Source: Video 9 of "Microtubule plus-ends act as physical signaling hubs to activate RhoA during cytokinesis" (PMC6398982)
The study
The authors use live TIRF microscopy of dividing Drosophila S2 cells, flattened on concanavalin A-coated glass, to follow fluorescently tagged cytokinesis regulators and ask how signals from microtubules determine where the cell cortex contracts.

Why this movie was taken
To view a regulatory kinase and the contractile machinery together in one dividing cell. A stable S2 line, with no drug or RNAi treatment mentioned, co-expresses Polo kinase tagged with EGFP (green) and myosin regulatory light chain tagged with RFP (MRLC, red; reports where myosin is). TIRF shows only the thin layer near the coverslip. Layout: Polo-EGFP alone top left, MRLC-RFP alone top right, merge bottom left, clock (min:s) bottom right. Frames were taken every 5 s; the printed clock runs from 00:00 to 09:56. The event that 00:00 marks is not stated. Played at 10 frames per second. Scale bar 5 µm.

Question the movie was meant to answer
How are Polo and myosin distributed over time relative to each other during division, and does the cell edge change shape?

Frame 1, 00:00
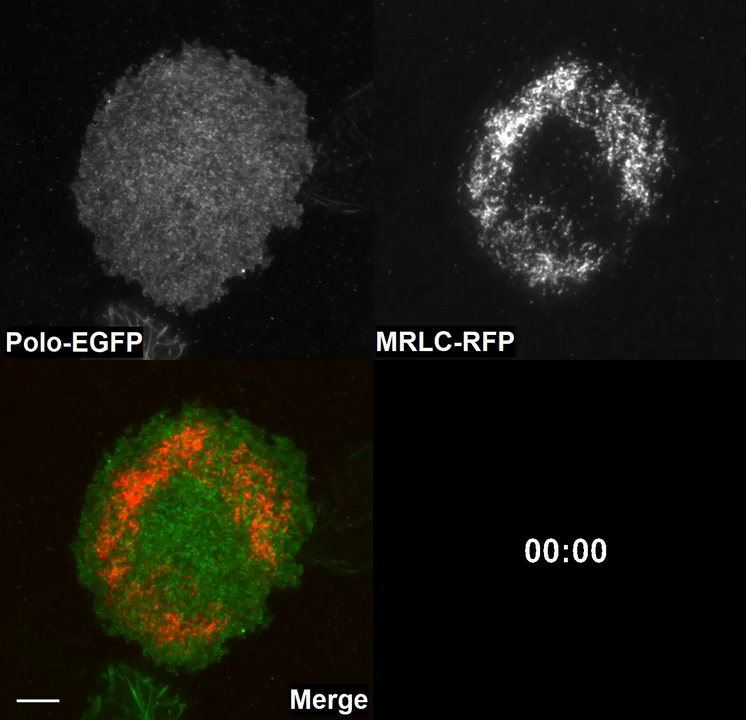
This *Drosophila* S2 cell must turn the position of its spindle into a local contraction of its cortex. In animal cells generally, Polo-family kinases help centralspindlin recruit the RhoGEF Ect2 (Pebble in flies). Active Rho1 then promotes actin assembly and, through Rho kinase, phosphorylation of the myosin regulatory light chain, so myosin II forms filaments that pull on actin. Microtubules deliver part of this signal to the cortex. The movie probes whether Polo appears where and before myosin gathers, and whether the edge then draws in. TIRF samples only the adherent cortex and the microtubules lying close to it.

The two components are not yet focused on a division plane. Polo is spread finely across the whole footprint, without visible filaments or an equatorial patch. Myosin is already assembled into many puncta, probably small filament clusters, in a broken ring inside the cell margin around a myosin-poor centre. The edge is ruffled but has no paired indentations, so no furrow has begun. The cell is probably in mitosis before cytokinesis, though no chromosome marker confirms the stage. Neighbouring cells carry Polo on fibres, probably interphase microtubules, where the protein Map205 is known to hold it; the diffuse Polo here fits a mitotic cell.

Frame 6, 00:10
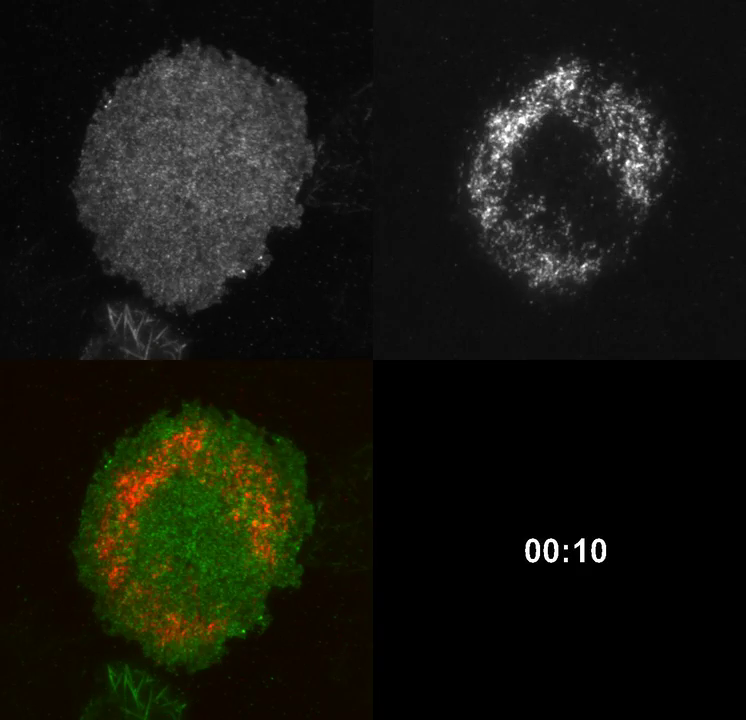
The cell still has no division plane: in 10 s neither Polo nor myosin becomes concentrated in a band, and the margin keeps its outline with no indentation. The myosin clusters hold the same broken ring around the same empty centre, and many can be matched from one moment to the next. The myosin network is therefore anchored enough to keep its pattern over seconds, even if single molecules exchange within it. MRLC is about a fifth dimmer all round the ring by 00:10, but an even drop over so short a time could be bleaching or unsteady excitation, so it is not yet evidence that myosin is disassembling.

Polo remains spread over the footprint. A few small bright Polo spots sit at the cell edge, slightly more than before, and the brightest keep their places throughout. They could be Polo on microtubule tips held at the cortex, or small aggregates, and they are too few to decide. They do not coincide with any local gain of myosin.

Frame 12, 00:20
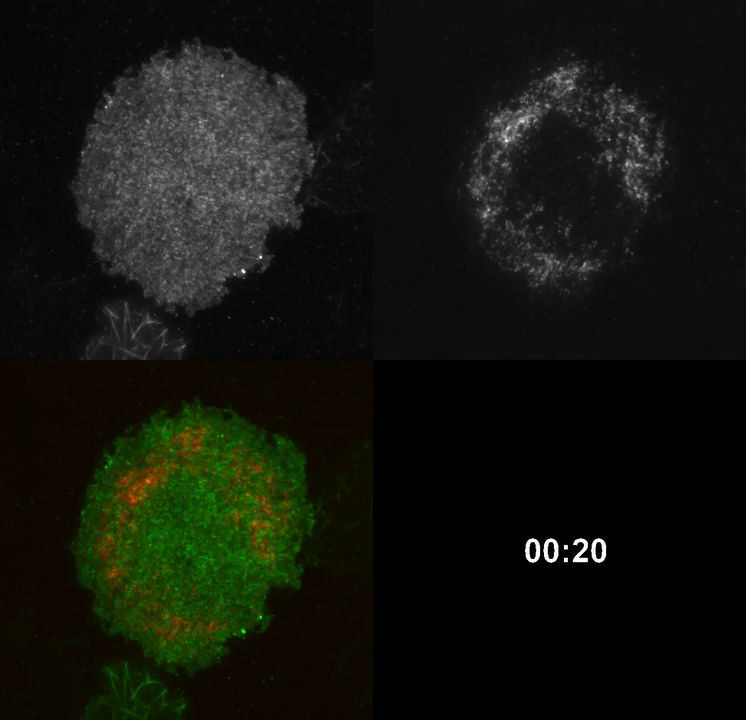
The cell still has not chosen a cortical site for division: Polo stays finely dispersed with no band, and the margin keeps its outline without indenting. MRLC drops clearly, but in a single 5-s step and by about a third everywhere on the ring, while the clusters keep their arrangement and the centre stays empty. The faint RFP background outside the cell falls in the same step. Myosin is therefore not moving toward an equator, and an imaging change in the RFP channel, probably its excitation, explains the drop better than a cell-wide fall in Rho kinase activity, which could not dim empty glass. Polo does not dim with it, so the membrane has not lifted off.

The two brightest Polo spots at the margin stay in place through the interval. They could be Polo held at a stable cortical or microtubule-tip site, or small aggregates, and myosin does not gather beside them.

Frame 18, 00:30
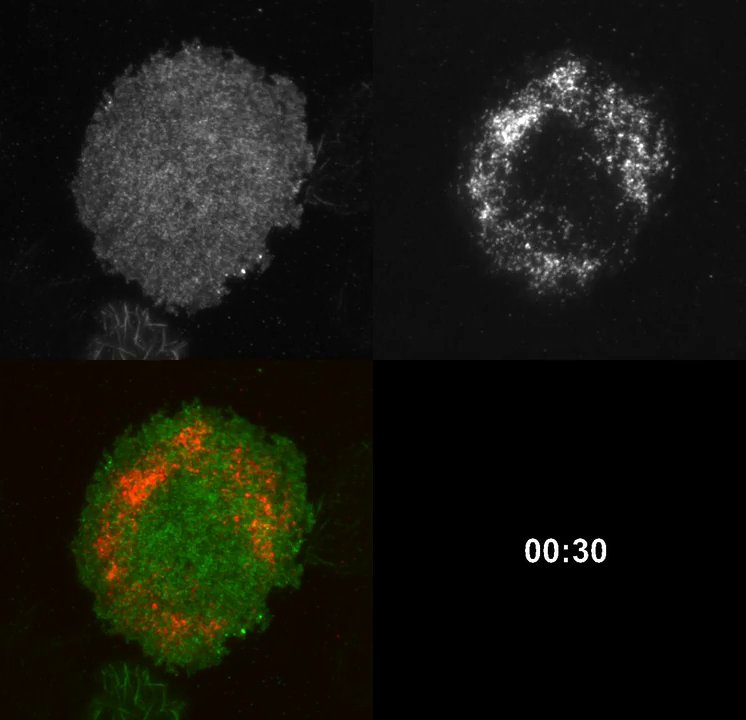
The myosin network did not collapse: MRLC jumps back in 5 s and is bright again all round the ring by 00:30, with the same clusters lighting up in the same places around the same empty centre. The RFP background outside the cell returns with it. The dip was therefore a fluctuation of the RFP channel, because myosin released from the cortex would be unlikely to rebuild the same pattern everywhere at once.

The recovery is not complete. At 00:30 MRLC is still about a quarter below its level at 00:05, while the background has almost fully returned. Some myosin may be leaving the cortex, although bleaching could also contribute to so even a loss. Comparing only the bright moments is the safer guide.

The distribution still shows no equator. Polo remains dispersed, its bright spots persist at the same stretch of margin without local myosin gain, and the outline does not indent. In the neighbouring cell, the Polo-bearing fibres shift and bend within 10 s, as moving interphase microtubules probably would, whereas this cell still shows no Polo-decorated fibres near the glass.

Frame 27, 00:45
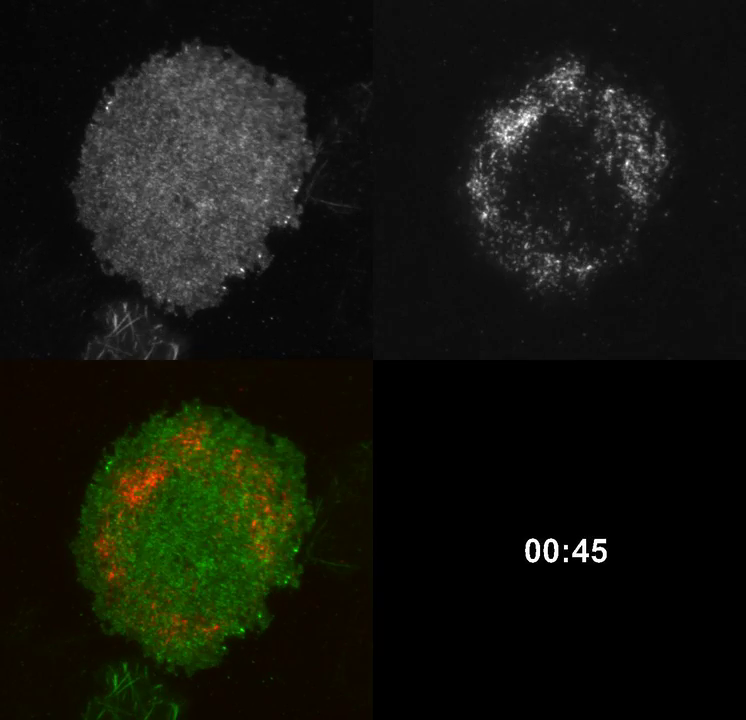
The cell is beginning to lose cortical myosin, but it has not set up a division plane: the broken ring persists around a nearly empty centre, Polo stays dispersed, and the margin does not indent. MRLC flickers at 00:35, when Polo blurs too and focus has probably slipped. In the brighter, sharp moment at 00:40 the ring is dimmer than near the start, and unevenly so: the stretch nearest the fibre-bearing neighbour has lost over a third of its signal, whereas the densest part of the ring has lost about a fifth. Bleaching or excitation should dim every part alike, so some of the loss is probably myosin leaving the cortex, fastest away from the dense part. Falling Rho kinase activity could cause this, but nothing here reports it.

The small Polo spots at the edge also change. The brightest pair has faded, while fainter spots now mark more of the same side of the margin. Such turnover makes fixed aggregates less likely and fits Polo exchanging at cortical sites, or perhaps at microtubule tips, although no microtubules are visible reaching them. Myosin has not gathered beside these spots, so they give no sign yet of local contractile signalling.

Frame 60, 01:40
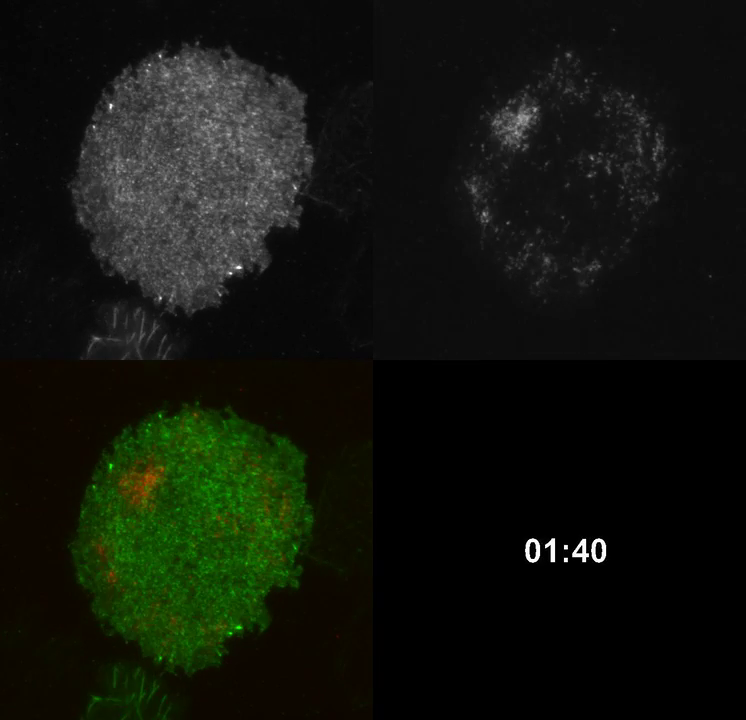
The cell is remodelling its cortical myosin unevenly, but still without an equator. MRLC flickers down at 00:55 and 01:40, yet in the brighter moments between, the ring grows sparser along much of its length while one dense patch keeps its signal and becomes more compact. This contrast confirms a real, selective loss of myosin: bleaching or a change in excitation should dim every part alike. From about 01:05, scattered puncta also extend from the arc opposite the patch into the formerly empty centre. They could be newly assembled filaments or clusters carried inward by cortical flow.

Polo does not explain this pattern: it stays spread across the footprint, with no enrichment over the patch or the inward puncta, and its texture does not change. Small Polo spots become more numerous at the margin, on the patch side and outside the far arc, still without local myosin gain, and the outline does not indent. The thinning may reflect falling Rho kinase activity outside the patch, though nothing here reports that activity directly.

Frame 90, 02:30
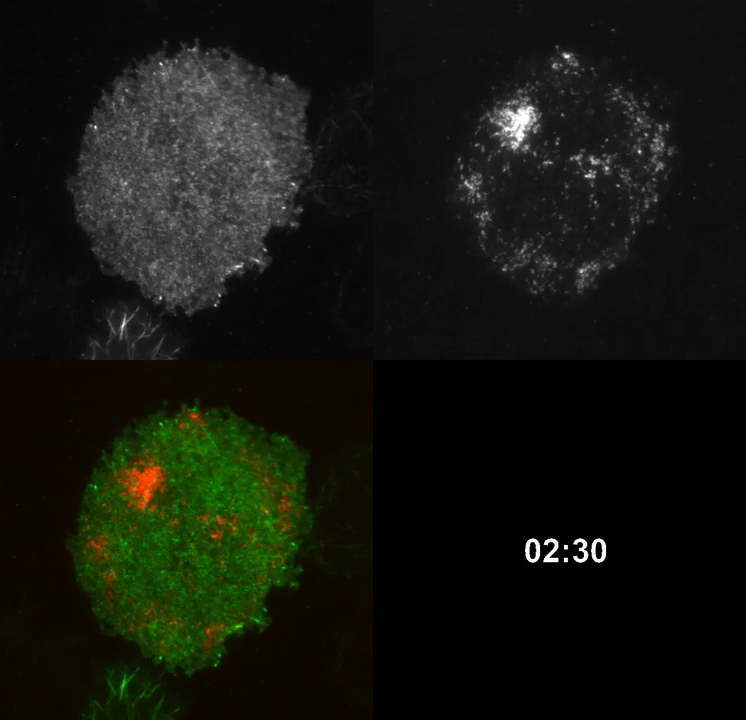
The cell has stopped losing myosin overall and is gathering it into local foci. Comparing the brighter moments at 01:45 and 02:30, the dense patch gains signal and becomes more compact, a small focus grows at the margin beyond the patch, and another tightens at the end of the far arc, while the fibre-poor stretches between them stay sparse. The inward puncta also draw together into a small cluster that hardly moves. That argues against sustained inward flow and fits local assembly or short-range contraction of an actomyosin network, though MRLC alone cannot separate these. A total that holds steady in the bright moments also makes bleaching a poor account of the earlier thinning.

Polo remains spread across the footprint and is not enriched at the patch or central cluster. At the end of the far arc, however, Polo spots and short streaks touch the tightening myosin. They are probably Polo on microtubule tips reaching the cortex, and this is a first hint of myosin gathering beside them. The outline has no paired indentation.

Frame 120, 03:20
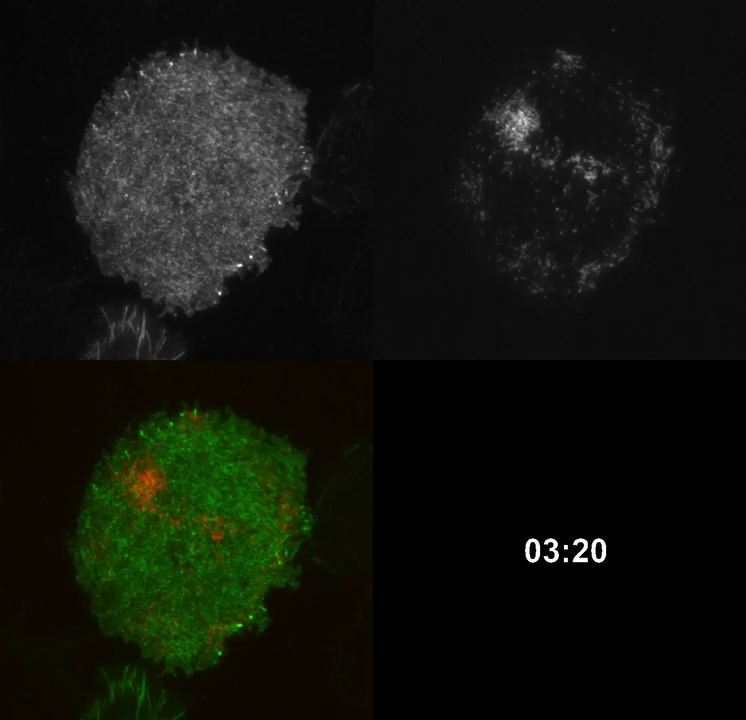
The cell's myosin now begins to bridge its formerly empty interior. From 02:55, new MRLC puncta collect between the dense patch and the central cluster, and they persist through 03:20. Patch, new puncta and central cluster form a broken line reaching partway across the cell. Because the central cluster stays in place, the line grows mainly in the gap, which favours local assembly over cortical flow toward the patch. This could be the start of an equatorial zone on the adherent cortex. Part of the ring remains, but the arc beside the patch keeps thinning, by about a fifth in the bright moments from 02:30. MRLC dims at 02:45 and 03:20, a flicker I discount.

A second change begins at the edge. By 03:05 a thin line of myosin puncta follows the margin at the lower end of the far arc, a stretch that had been almost bare, and bright Polo spots sit along it, with more spots on the other side of the margin. Microtubule tips carrying Polo may be promoting Rho1 signalling there, but the match in place does not show cause. Polo is not enriched along the bridge, and the outline has not furrowed.

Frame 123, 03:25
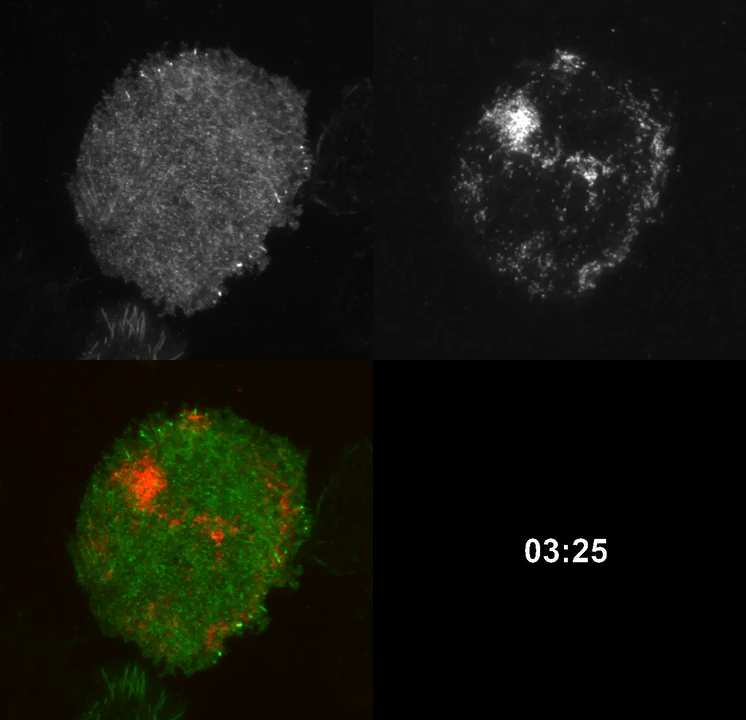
The cell keeps its partial myosin bridge without visibly extending it: the dense patch, the puncta beside it and the central cluster hold their places, and a sparse gap still separates the cluster from the opposite arc of the ring. MRLC brightens everywhere in this single 5-s step, on clusters that were already there, so this is the flicker recovering and not a burst of myosin assembly. The arc beside the patch returns only as the sparse remnant it was before the dip. Along the far margin, the thin line of myosin is visible again just inside the Polo spots.

Polo does not change measurably across the footprint, so the RFP flicker does not carry over into the Polo signal. The neighbour's Polo-bearing fibres do dim, and they stay dimmer over the following moments, probably because its own microtubules have shifted. Spots and a few short streaks persist at the margin, consistent with Polo on microtubule tips. Polo is not enriched along the myosin bridge, and the edge has not furrowed.

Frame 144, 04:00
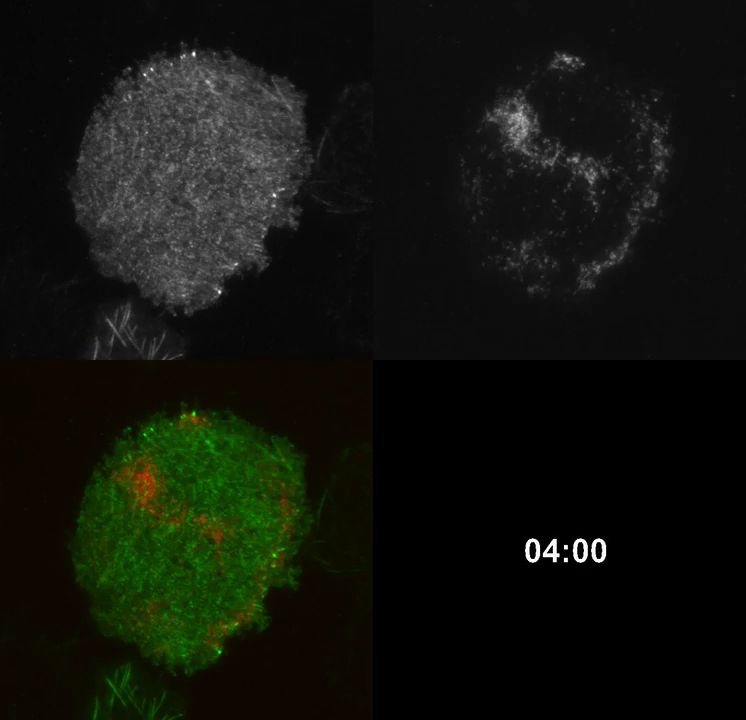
The cell is building two myosin structures while the rest of the ring thins. The bridge consolidates: the patch, the puncta beside it and the central cluster stay in place, and the gap between them narrows until they form a nearly continuous band by 03:55. Because its ends do not converge, local assembly or recruitment remains more likely than flow. At the same time the far arc extends along the margin, and by 03:40 a narrow, almost continuous line of myosin follows the edge where Polo spots had collected. The arc beside the patch grows sparser in the bright moments. The general dimming at 04:00 is the familiar one-step flicker.

Polo spots lie within or just outside the far myosin line, so this gain fits Rho1 signalling near Polo-bearing microtubule tips, although neither Rho1 nor tubulin is imaged. Longer Polo streaks also appear near the margin by 03:40, probably Polo on microtubules near the cortex. Along the bridge Polo shows no such enrichment, so the two structures may be fed differently. The margin has not visibly furrowed.

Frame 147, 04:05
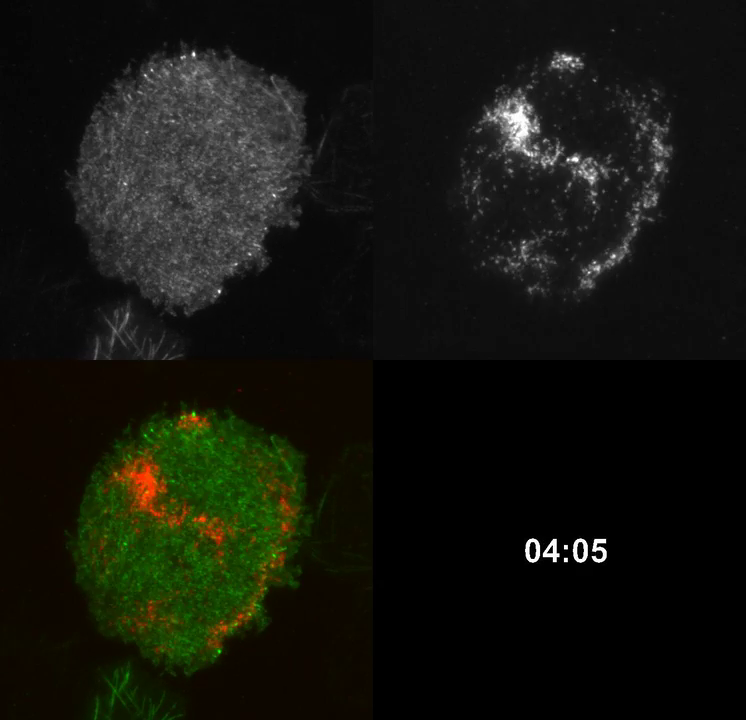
The cell holds its partial myosin bridge in place without extending it. MRLC brightens on every part of the array in one 5-s step, over the same pattern of clusters, so this is the flicker recovering rather than a burst of myosin assembly. The dense patch is again the strongest myosin site. One small focus, at the end of the central cluster facing the patch, brightens more than its surroundings. Myosin may be assembling there, where the bridge is thinnest, but one time point cannot establish it. The far arc reappears as a continuous line along the margin with Polo spots on it, and it is still separate from the bridge.

Polo itself does not change measurably in this step. A longer streak near the margin persists, probably Polo on a microtubule close to the cortex. Polo is not enriched along the bridge, and the margin has not visibly furrowed.

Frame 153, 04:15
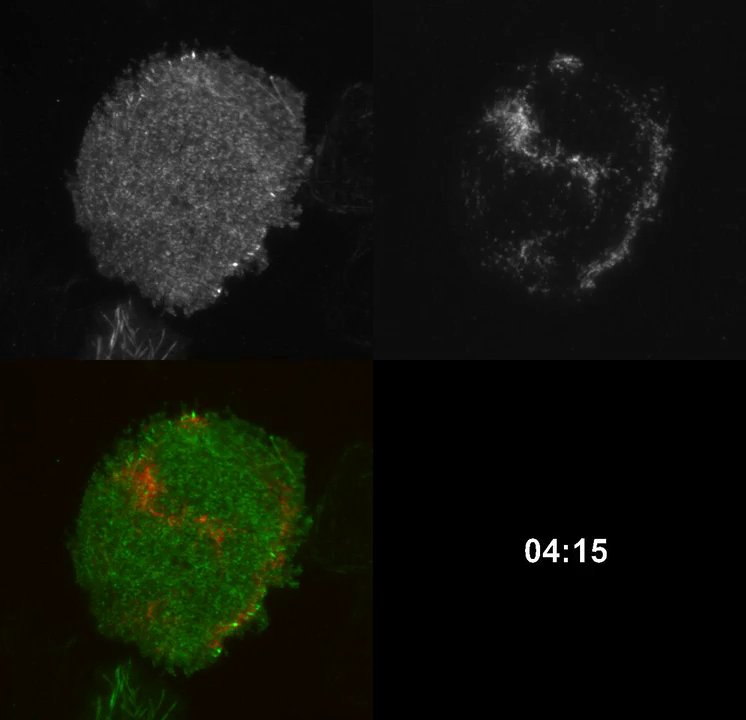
The cell keeps its partial myosin bridge, and the join between the patch and the central cluster is more secure. The small focus where the bridge was thinnest remains among its brightest points at 04:10 and 04:15, even as MRLC dims everywhere. That persistence supports local myosin assembly there, which one time point could not establish at 04:05. The bridge still stops short of the arc across the cell. The sparse arc beside the patch dims only in proportion to the rest at 04:15, but it has been thinning for minutes, so its faintness is also a real loss of myosin.

Polo spots along the far margin become more conspicuous, and one brightens sharply between 04:10 and 04:15. Polo on microtubule tips reaching the cortex is a likely explanation. The myosin line beside these spots shows no further gain in these 10 s, when the flicker would hide a small one, but it already follows the same stretch of edge. Polo is not enriched along the bridge, and the edge has not visibly furrowed.

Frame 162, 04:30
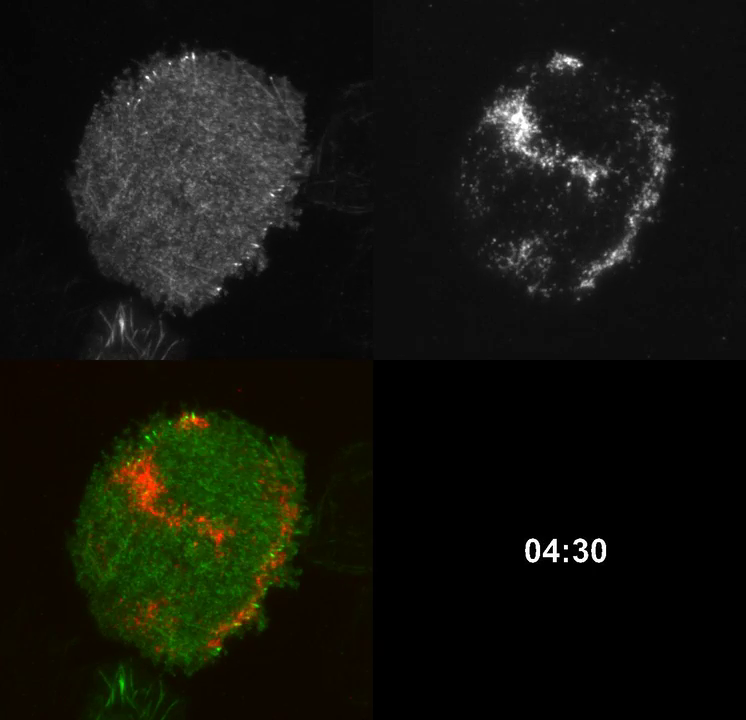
The cell appears to be bringing more Polo-bearing microtubules against its cortex, and myosin is gathering where they touch it. By 04:30 a row of short Polo streaks, pointing roughly outward, marks the margin between the dense patch and the neighbouring small focus, and Polo spots now sit on that focus as it grows. Others persist along the far arc, whose myosin keeps strengthening, and faint longer fibres cross the footprint. The streaks stay when MRLC is bright, which supports Polo on microtubules and their tips, although no tubulin marker confirms it.

Myosin brightens by 04:20 across the same pattern, the usual flicker. The sparse arc beside the patch does not recover fully: it is now fainter than at 04:05 and about half its strength at 02:55. Myosin is therefore leaving a margin with few Polo tips while it builds up at two margins that have them. The bridge remains continuous but still stops short of the far arc. The small focus I singled out at 04:15 stands out less by 04:30, so that burst of assembly there was probably brief. Polo is not enriched along the bridge, and the margin shows no clear indentation.

